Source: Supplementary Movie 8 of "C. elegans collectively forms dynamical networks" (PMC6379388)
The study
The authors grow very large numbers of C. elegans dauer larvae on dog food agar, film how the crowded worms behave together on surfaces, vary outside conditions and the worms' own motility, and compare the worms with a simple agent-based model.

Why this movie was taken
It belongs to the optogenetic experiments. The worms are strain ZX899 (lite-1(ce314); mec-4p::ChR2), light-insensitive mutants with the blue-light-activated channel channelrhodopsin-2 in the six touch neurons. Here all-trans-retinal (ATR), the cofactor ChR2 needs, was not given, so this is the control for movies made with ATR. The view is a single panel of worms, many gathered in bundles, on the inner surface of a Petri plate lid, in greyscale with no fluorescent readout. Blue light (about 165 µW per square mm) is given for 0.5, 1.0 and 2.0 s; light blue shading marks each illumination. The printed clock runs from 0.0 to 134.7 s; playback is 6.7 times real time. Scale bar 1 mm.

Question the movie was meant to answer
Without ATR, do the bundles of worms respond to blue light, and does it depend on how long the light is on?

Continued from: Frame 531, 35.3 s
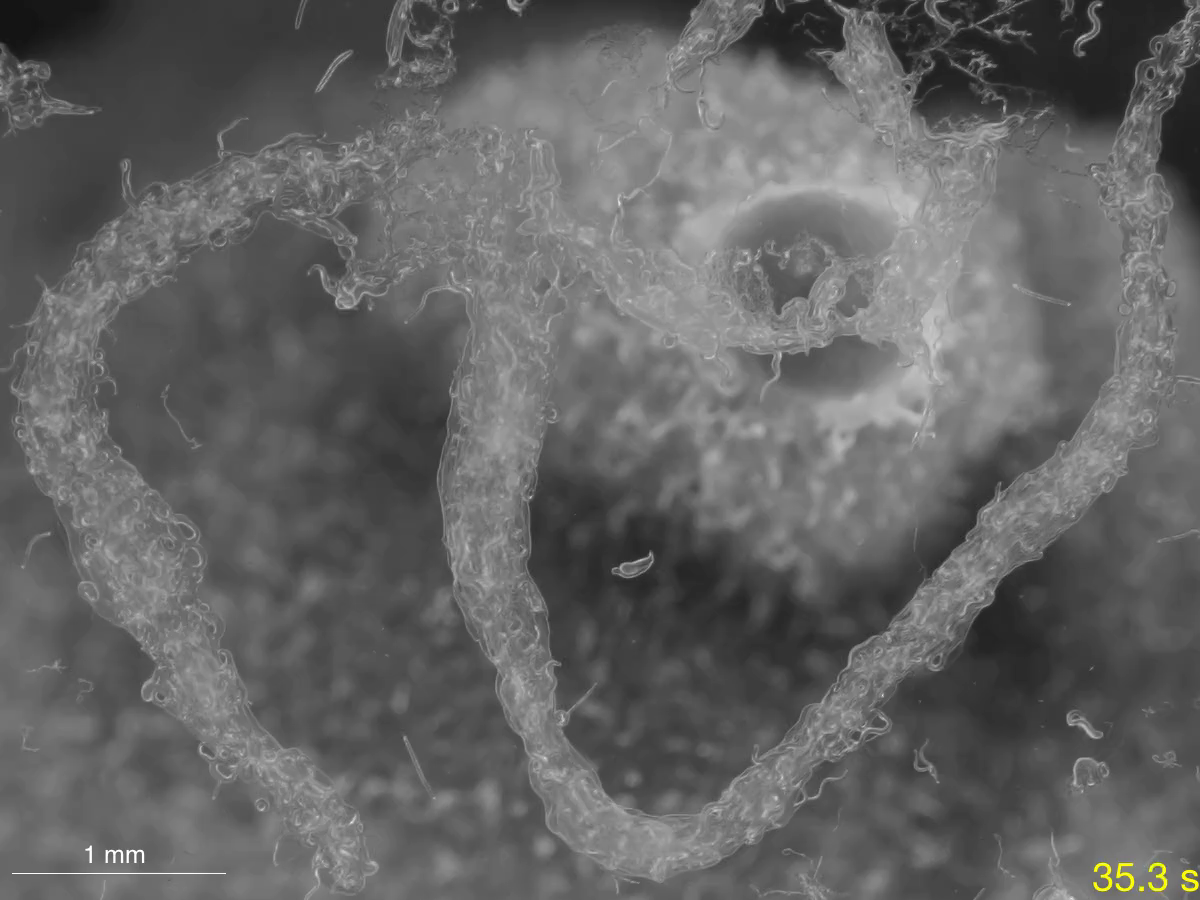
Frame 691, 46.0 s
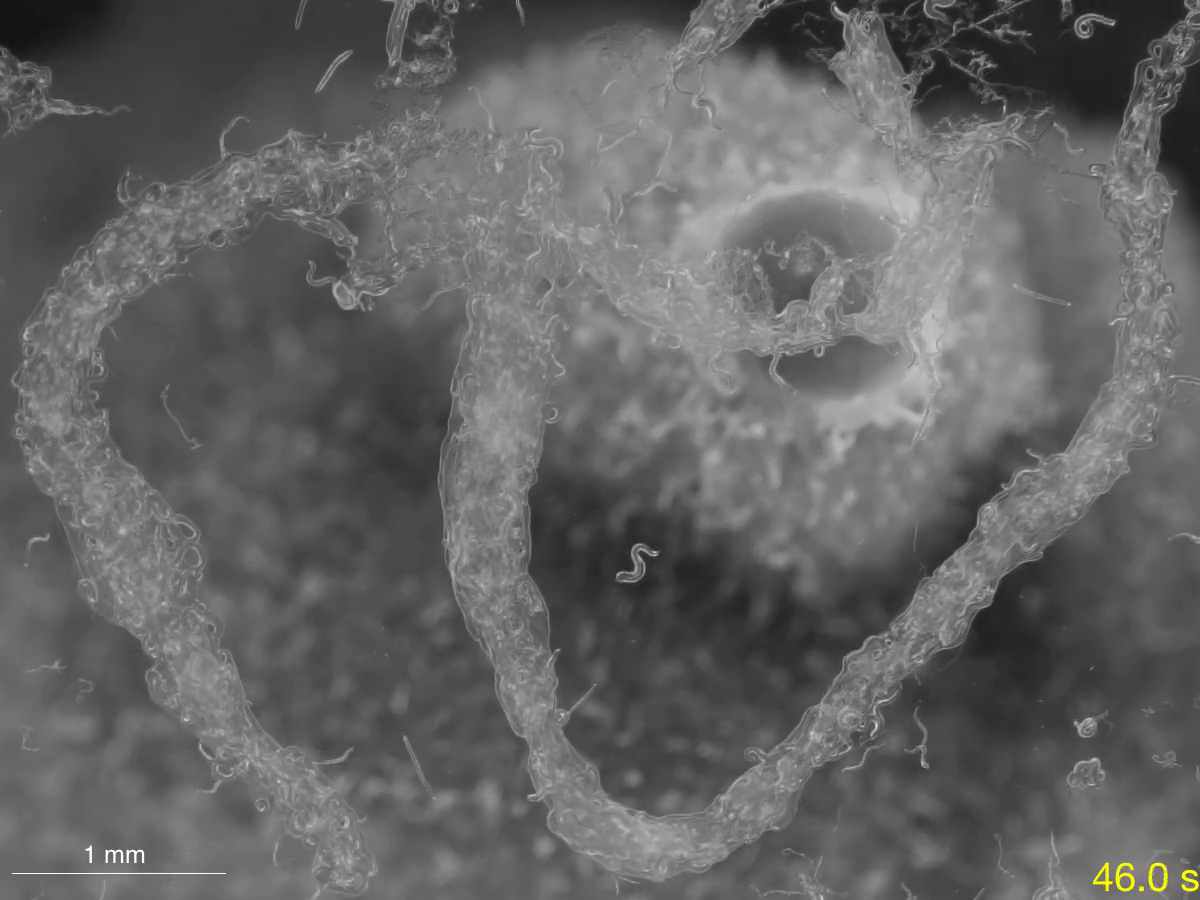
The bundles hold together for nearly 11 s after the second pulse, so doubling the exposure produces no dispersal: their area, thickness and junctions stay the same to within a few per cent. What does change, briefly, is activity. About 1 s after the light, worms in the left, central and right bundles all move more than before it, about 1.5 times the dark level overall, and this settles within about 4 to 5 s. A similar, slightly weaker stir followed the first pulse, so it probably follows the light rather than chance. Whether warmth, residual light sensing, a trace of working ChR2 or a switching disturbance causes it is not shown.

The worm stretched along the right-hand bundle's lower side comes free by about 36.6 s, during this stir, but stays beside the bundle; one departure is not dispersal. The tangled pair below it draws out into a longer, loosely joined shape.

The isolated group reopens by about 37 s, then unfolds gradually into an S by 44 to 46 s, without travelling. Its contour is now about one dauer long but thick, which fits two worms lying in parallel, as the earlier coil with a second body beneath it suggested.

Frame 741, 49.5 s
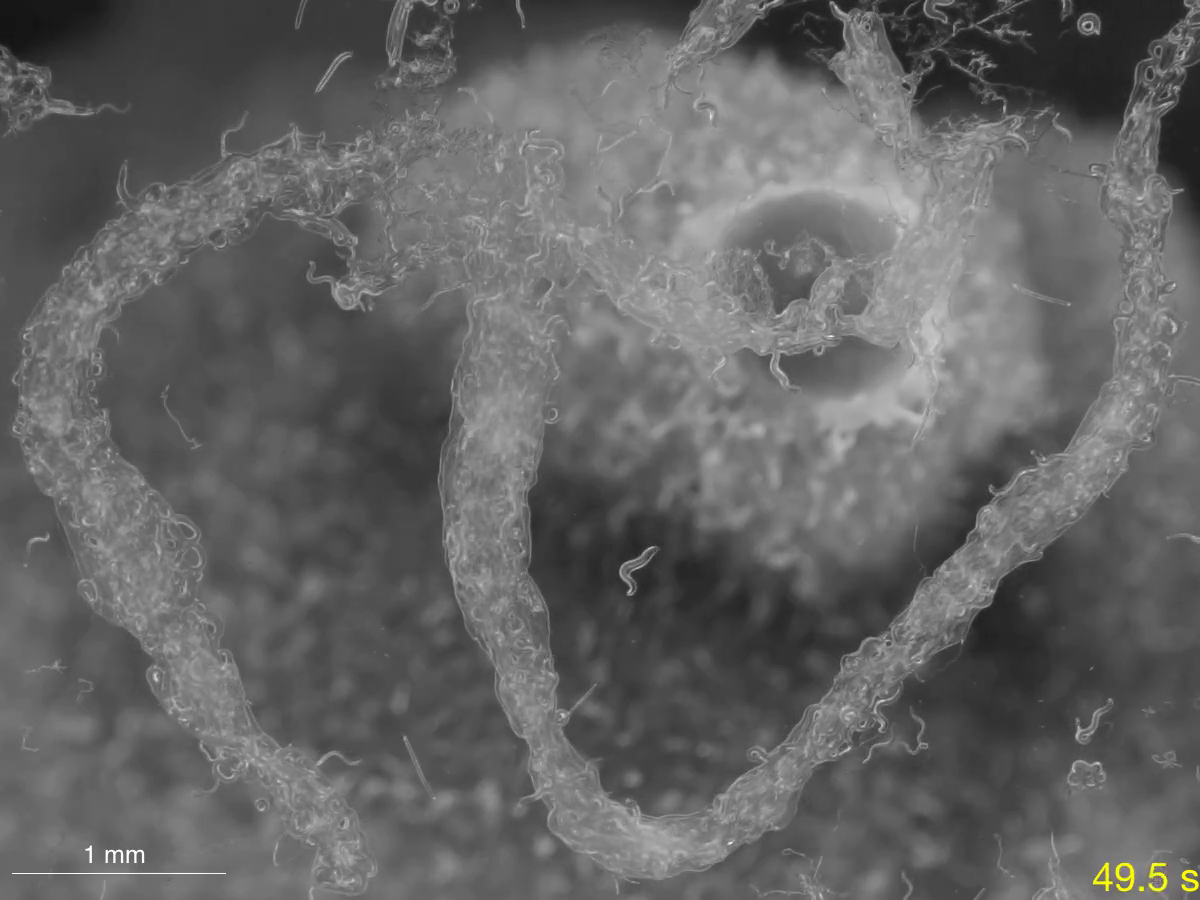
The bundles are still intact about 14 s after the second pulse, with no light on, so no late dispersal appears. What moves is individual worms, and neighbouring isolated ones do opposite things: near the far upper margin a hooked worm closes into a tight coil by about 47 s and stays coiled, while beyond the right-hand bundle a compact, coiled worm or pair opens into a long S. A shared, light-driven command would be expected to push worms in a more similar direction, so this looks like each worm's own motor activity, with water films probably helping to hold coils shut.

The isolated group loses its sharp upper bend by about 47 s and settles into a shallower S, again without travelling. It looks thicker than nearby single worms, which favours two worms lying in parallel, though a surrounding film could also thicken the outline. The worm freed from the right-hand bundle's lower side remains close beside it.

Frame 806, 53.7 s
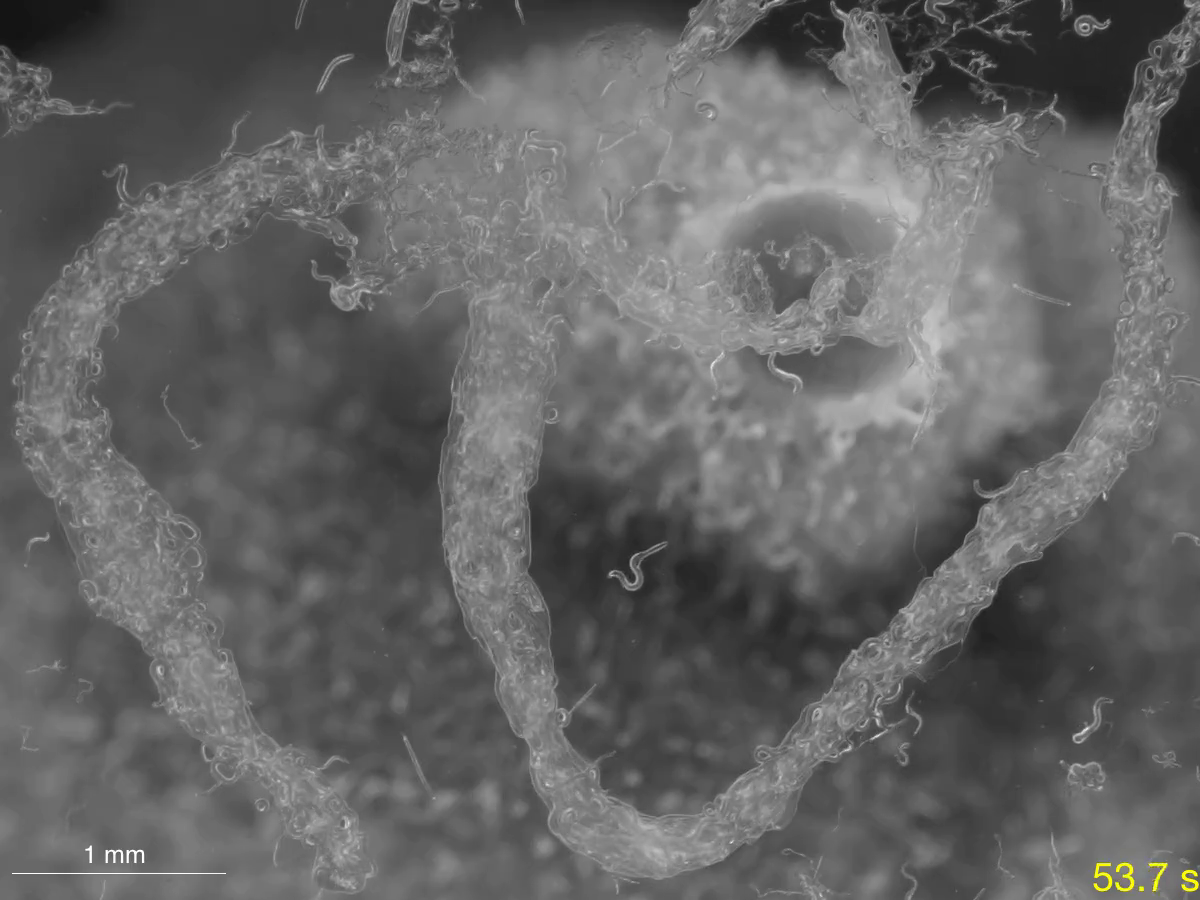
The bundles remain intact about 18 s after the second pulse, with no light marked, and individual worms keep exploring from a cohesive crowd. On the right-hand bundle's upper side, one worm pushes an end out by about 50.3 s, sweeps it and bends it into a hook by 53.7 s while the rest stays in the bundle. Its body-wall muscles probably keep bending against the capillary film without generating enough thrust to break free.

The isolated group curls its lower end from about 51.6 s, then opens it into a broader, deeper bend by 53.7 s, again without travelling. Its body or bodies are thus active, and the surrounding film probably hampers propulsion. The coiled worm near the far upper margin now extends one end, so the film does not lock a coil shut. The small group below the right-hand bundle rearranges, its members looking more separate. These scattered movements supply a fresh dark baseline for the longest pulse.

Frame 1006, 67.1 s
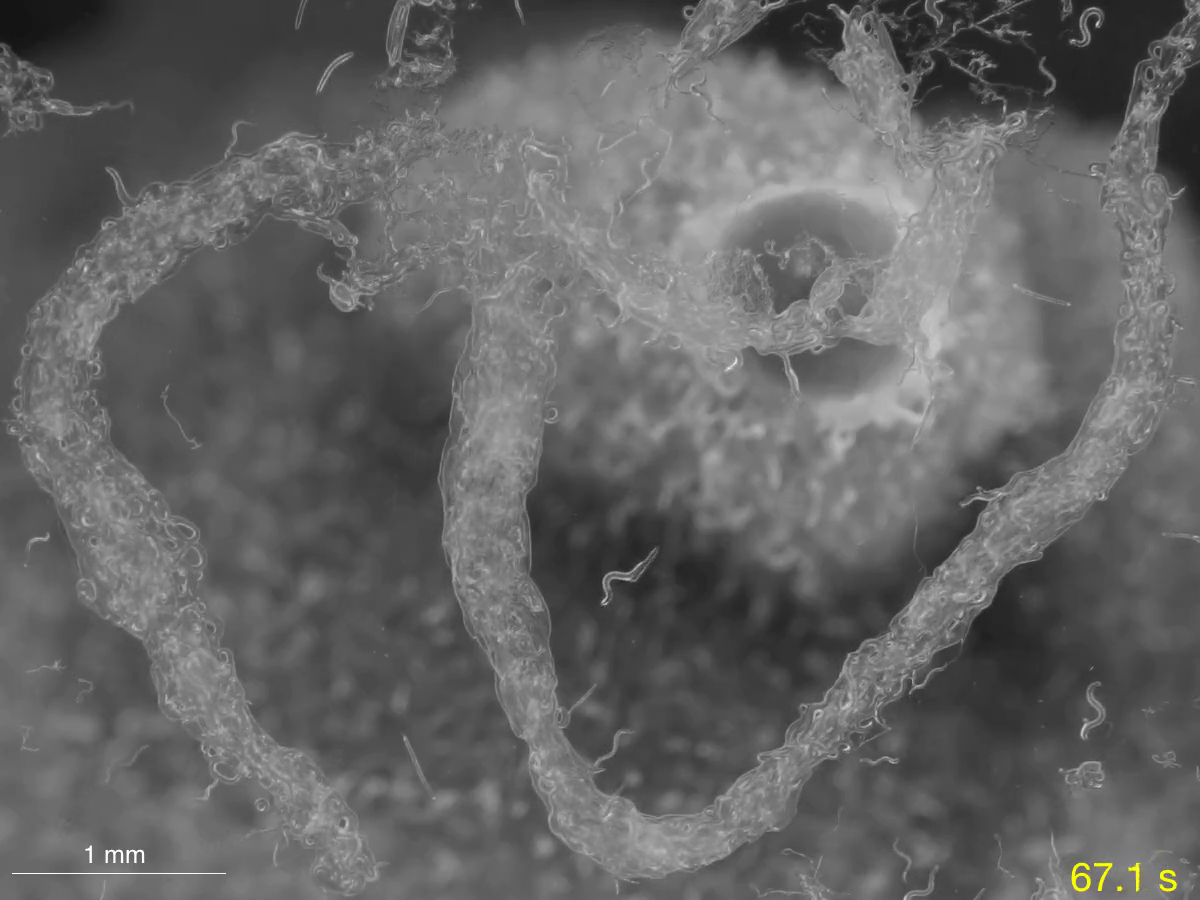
The bundles hold together about 32 s after the second pulse with no light marked, and their margins both lose and recapture worms. A free worm beside the right-hand bundle's lower side, one of the two that had been tangled, meets the margin by about 56 s, forms a loop against it until about 63 s, then is drawn in and lies along the edge by 67.1 s. Surface tension probably pulls it in once the water films merge, although its own bending may have brought it into contact. A smaller neighbour keeps wriggling but stays free.

The hooked worm on that bundle's upper side straightens outward by 60.4 s, hooks again, then re-extends, still anchored. The isolated group likewise opens, re-bends and opens while hardly moving from its place, so its motor circuit works while the film probably limits thrust. Near the far upper margin, the coiled worm begins to unwind by about 63 s and reaches an S by 67.1 s. The timings differ, which again fits spontaneous activity.

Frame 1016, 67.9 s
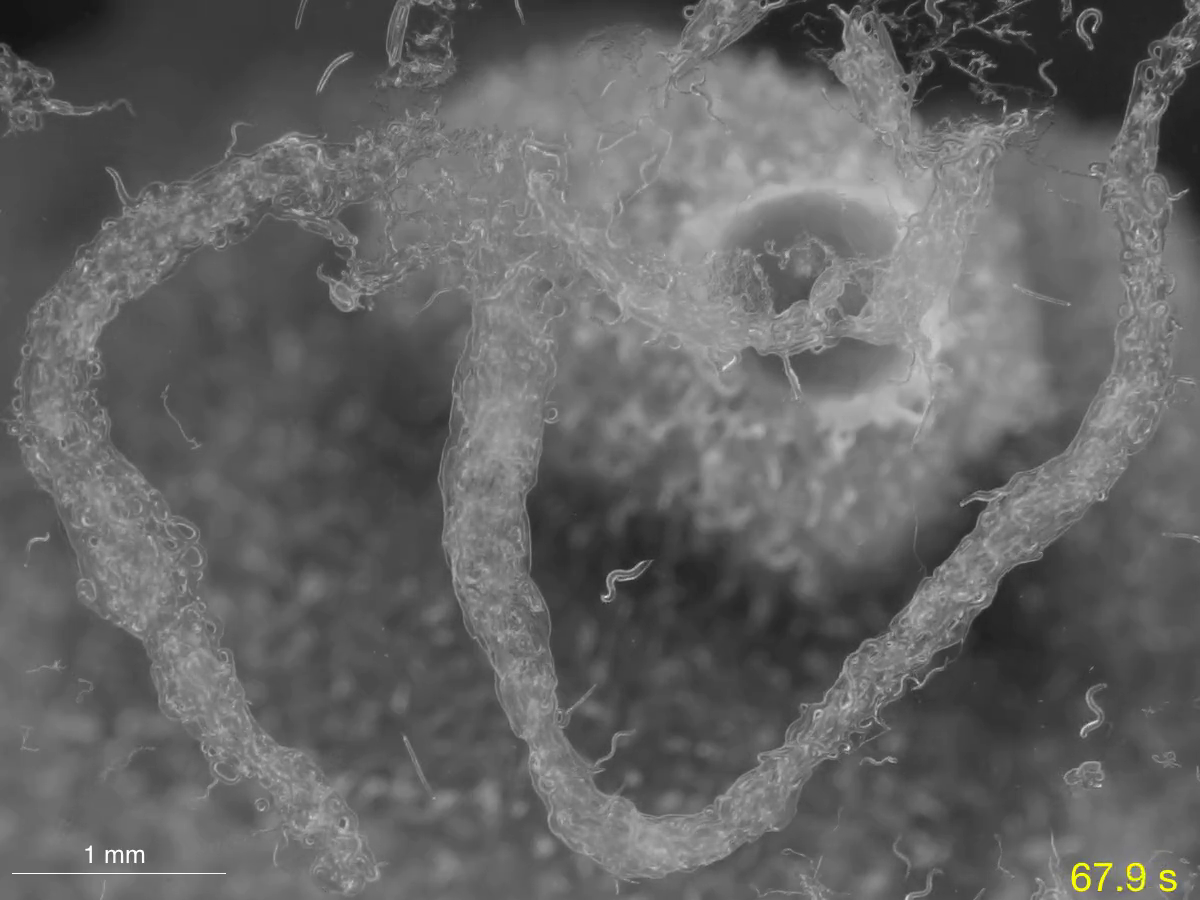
The bundles do not change visibly over these 0.8 s, about 33 s after the second pulse, and no illumination is marked. Their margins and junctions hold, and the hooked worm on the right-hand bundle's upper side stays extended and anchored.

Only free worms move appreciably. The isolated group swings its longer arm down toward its middle in small, steady steps, again without travelling. Near the far upper margin, the S-shaped worm straightens its lower bend, leaving a hook. Beyond the right-hand bundle, another S-shaped worm shifts its upper end slightly. Smooth bending at this pace is probably ordinary contraction and relaxation of body-wall muscle, slowed by the water film, rather than an abrupt escape.

Because these changes happen in the dark, they show how much a free worm can shift posture in under a second. A similar change during the 2.0 s pulse would not by itself indicate a light response.

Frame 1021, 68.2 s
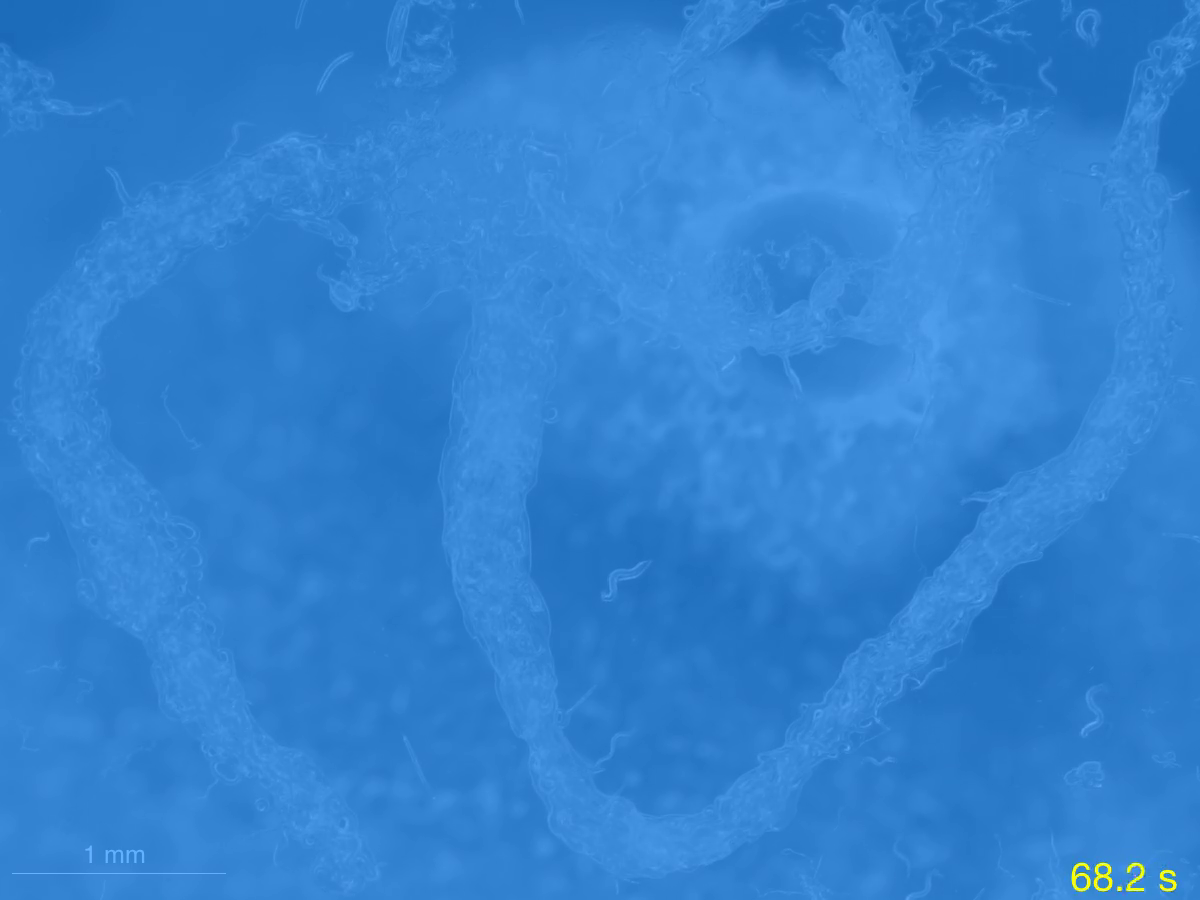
The third pulse has just begun, and the bundles show no shared reaction within at most 0.3 s of light. Their margins and junctions hold, the worms bridging the opening stay in place, and the anchored worm on the right-hand bundle's upper side remains extended. The isolated group and the free S-shaped worms also keep their postures, although the shading could hide faint twitches.

If this is the 2.0 s exposure, its first moments are no stronger than those of the earlier pulses: at the same intensity, only duration adds dose, reaching about 330 µJ per square mm. In other work, retinal-loaded ChR2 passes its largest current soon after light onset, then settles to a lower sustained level. Early stillness is therefore expected from the first two pulses. What this pulse can newly test is whether sustained light lets weak residual current, other light sensing or slight warming build into movement across the bundles, so its second half and the seconds afterwards matter most.

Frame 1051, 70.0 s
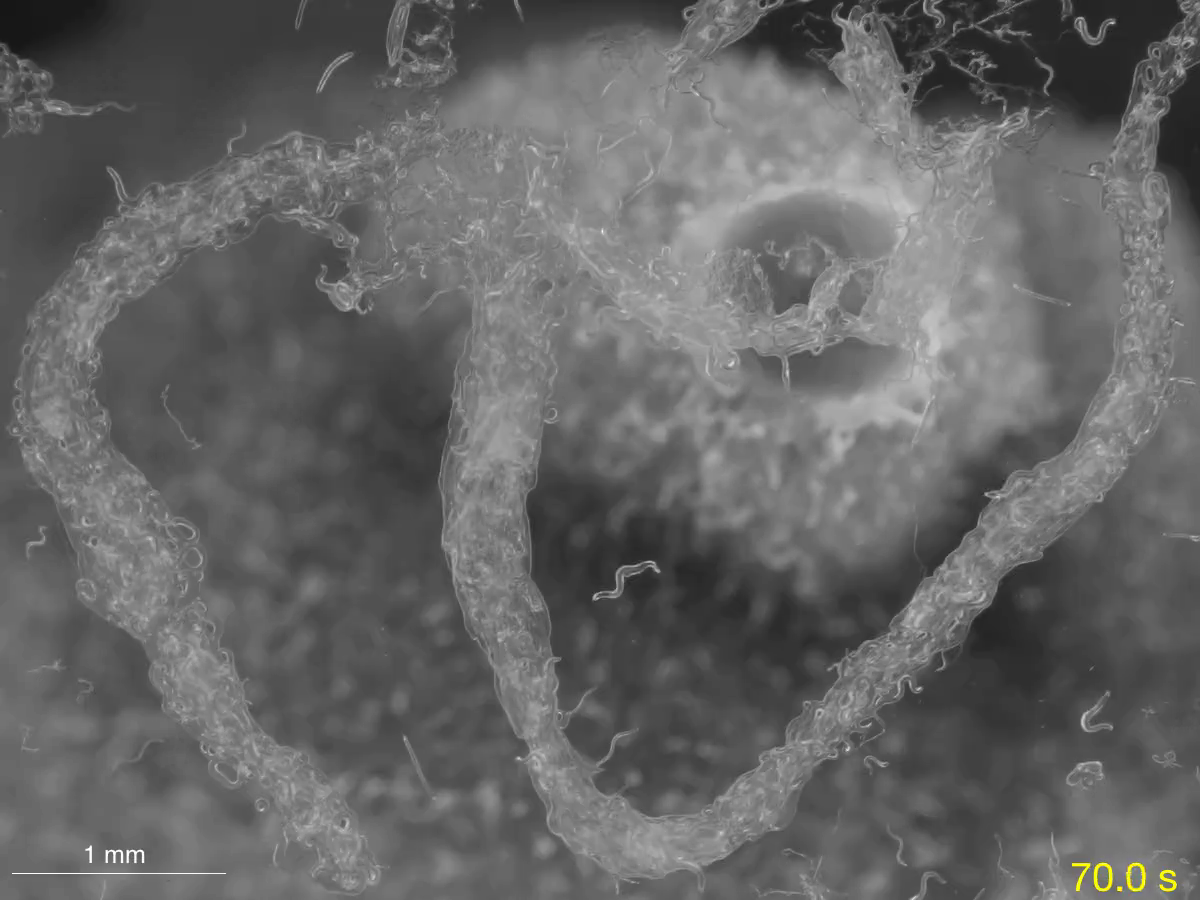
The bundles come through the longest pulse intact, with no shared contraction, loosening or shedding of worms. The light is still on at 69.8 s and off by 70.0 s, which fits the 2.0 s exposure, and the margins, junctions and bridge across the opening hold throughout. Four times the first dose therefore does not make the crowd let go, as expected if ChR2 without retinal leaves the touch neurons almost silent.

The crowd is not wholly indifferent, though. From about 1 s into the light the worms inside the right-hand bundle move roughly one and a half times as fast as in the preceding dark; any rise in the left and central bundles is smaller and harder to judge under the shading. Free worms move at the same time: the isolated group spreads its ends into a stepped shape, the hooked worm near the far upper margin opens into a U, and the S-shaped worm beyond the right-hand bundle folds more sharply. The anchored worm on that bundle's upper side pulls back, while the end hanging below the bridge straightens. Each bend has a counterpart in the dark, but their timing together suggests a weak, retinal-independent response to light or warming, or very slight ChR2 activity. Delayed dispersal remains to be tested.

